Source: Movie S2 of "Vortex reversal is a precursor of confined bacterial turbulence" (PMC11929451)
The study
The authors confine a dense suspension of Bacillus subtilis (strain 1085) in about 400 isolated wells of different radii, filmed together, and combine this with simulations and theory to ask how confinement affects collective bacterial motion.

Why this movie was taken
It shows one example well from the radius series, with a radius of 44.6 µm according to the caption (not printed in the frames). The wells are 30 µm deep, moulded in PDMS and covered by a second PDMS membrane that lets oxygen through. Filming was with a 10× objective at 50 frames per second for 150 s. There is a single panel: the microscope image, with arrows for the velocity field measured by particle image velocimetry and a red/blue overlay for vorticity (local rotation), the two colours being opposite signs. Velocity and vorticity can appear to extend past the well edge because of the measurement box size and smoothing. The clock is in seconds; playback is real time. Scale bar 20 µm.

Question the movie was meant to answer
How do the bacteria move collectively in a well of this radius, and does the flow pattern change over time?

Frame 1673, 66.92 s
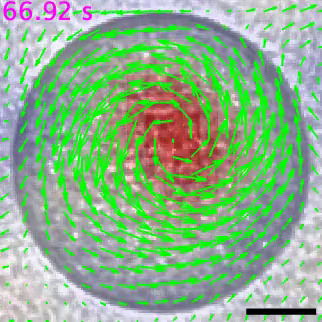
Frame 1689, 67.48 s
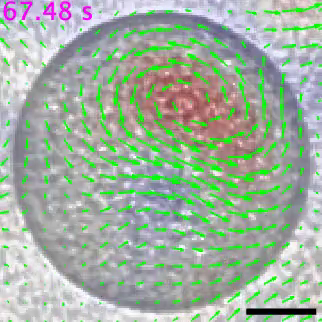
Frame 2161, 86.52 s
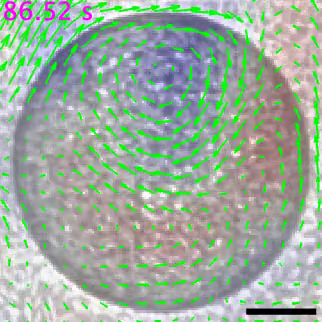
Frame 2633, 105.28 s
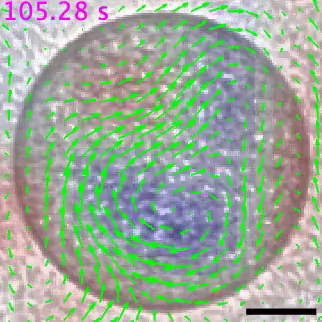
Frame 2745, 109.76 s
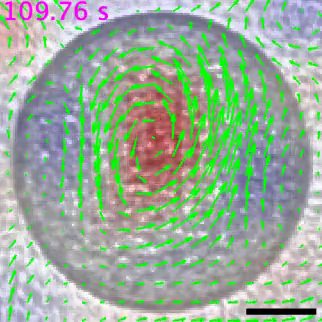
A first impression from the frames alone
Rare, sub-second bursts of well-wide rotation, much faster than usual, in both senses. Seen: near 66.9 s (counterclockwise), 117.9 s and 149.5 s (clockwise), arrows lengthen through most of the well around a tight intense core, far beyond typical frames. The first decays within about 0.6 s, the second within about 0.8 s, and the third is already slower 0.28 s later. Arrows outside the well do not lengthen to the same degree, which argues against a frame-timing error scaling every velocity. Known: at this scale there is no inertia, so flow follows instantaneous propulsion and alignment. Inference: speed may rise more than proportionally as cells join one loop, through alignment feedback or a fall in effective viscosity from pushers under shear. The burst may then destroy itself when the stronger flow bends or tilts the cells. A rare-event tail would differ from simple Gaussian wandering of net rotation.

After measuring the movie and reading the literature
Whole-well spin bursts are consistent with chance
In one small well of swimming bacteria, the whole fluid spins about two and a half times faster than usual three times in 150 seconds, but such peaks are about as large as random fluctuations with the same memory produce, and the movie shows the study's 42.9 µm 'random motion' well rather than the 44.6 µm well in its caption.

Dense swimming bacteria in a well slightly smaller than their natural vortex mill about here in shifting swirls. A first reader noticed that three times the well seemed to spin up and collapse within a second, and proposed runaway alignment that destroys itself.

What the claim needs first. The mechanism needs cell-level alignment or viscosity data, which do not exist here, and more wells of this size; neither could be tested. An independent velocity check from the raw images was inconclusive at the bursts.

What is seen. All 3 of 3 events are present, in one well. Decoded mean speed reaches 9.0, 9.8 and 9.8 µm/s at 66.9, 117.9 and 149.5 s against a median of 3.7, with 91-97% of the motion net rotation. Each is about 0.84 s wide, the last cut off, and builds through successive frames. Arrow coverage agrees with colour (r = 0.987) and arrows outside do not follow (r = 0.005), so a timing or display fault is unlikely. A fourth event at 58.2 s and weaker ones form a graded series.

Are they special? The reader's own refutation test was a Gaussian process with the same memory. Surrogates match the largest energy, spin and squared vorticity (p = 0.24-0.46). Speed rises with rotational order no more steeply than in surrogates, and there is no excess slump afterwards. The test flags bursts made 1.5 times faster. Against this, a Gaussian model fitted without the bursts makes the third-highest peak marginal (p = 0.03-0.09), though that fit is biased against chance and the maximum remains ordinary (p = 0.19-0.32). A modest excess is not excluded. In 0 of 2 other wells does a heavy tail appear, but both are in other regimes.

Which well this is. The caption says R = 44.6 µm, which the paper shows never reversing; that well is in sm04. This file matches raw file sm01 at all six frames compared, and its spin memory follows the R = 42.9 µm 'non-coherent random motion' curve. Yet vortices are visible, with spin reaching near the neighbouring well's steady value. Noise-excited rotation just below threshold is the simplest inference, since the theory damps rotation in small wells and omits noise. Smoothing may tidy the vortices, and moving material outside suggests leakage, a known problem below 44 µm.

As a claim of special bursts the finding is not supported; the well's identity is the more useful result.

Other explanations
1. Alignment feedback or fall in effective viscosity, then self-destruction (first reader). For: speed rises with rotation order (Spearman 0.50); third peak marginal when bursts are left out. Against: surrogates give 0.47, no excess slope or post-burst slump. Cell alignment and viscosity are not measurable here. About 12%.

2. PIV, timing or display artefact. For: bright-field PIV is smoothed with a 10.4 µm Gaussian, which can make noise look vortex-like. Warping raw frames by the decoded flow gives only weak support at bursts (correlation 0.018 +/- 0.007 at full forward speed, 0.029 at half speed, 0.021 with no motion, 0.004 reversed; 11 pairs), although at 2.5-4 µm/s forward beats reversed, 0.0227 against 0.0123 (279 pairs). Against: multi-frame persistence, the inside-only effect, and spin memory of about 1 s against a 0.04 s filter. About 8%.

3. Leaked suspension between the membranes drives the well. For: vorticity outside is 0.25 per s with memory like that inside, against 0.065 and fast decay around the R = 44.6 well; Fig. S3 reports clockwise bias from leakage in wells below 44 µm. Against: outside and inside coverage are uncorrelated; mean spin is near zero, slightly counterclockwise, not clockwise-biased. About 5% as the cause; some influence on this well stays open.

4. Bistable visits to the stable-vortex state. For: spin reaches near the steady value. Against: spin is Gaussian-like (kurtosis 0.09) without plateaus. About 3%.

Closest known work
Nearest opened: PMC11929451 (source). Same well; gives its spin memory and a subthreshold explanation. Left as new: the size, both senses and near-Gaussian statistics of its rotation, and that vortices are visible in a well called non-coherent.

PMC5095218 (passages read): concentrated semen in a ring; rotation above a threshold, and damped oscillating rotation that may lie below a secondary threshold. Same kind of near-threshold rotation; differs in cells, geometry and an oscillating rather than random time course.

Openings only: PMC6203773 (B. subtilis vortices stabilised by pillars), PMC11481389 (bacterial turbulence from two to three dimensions), PMC12541401 (E. coli in quasi-2D droplets). None mentions rotation bursts in its opening. Coverage was six searches.

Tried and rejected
Heavy-tail tests on energy, speed, spin and squared vorticity: no excess in surrogates using all frames; third peak marginal when bursts are excluded from the fit. Rise/fall asymmetry and post-burst collapse: none. Superlinear speed-order relation: none beyond Gaussian. Brightness or focus change: none. Common mode with motion outside: none. Per-frame rescaling of arrows: rejected, because coverage varies over fivefold and tracks colour. Raw-frame warping: inconclusive at bursts. Direct PIV on raw frames: not possible at 0.28 s spacing. First circle fit failed on a script error, redone.

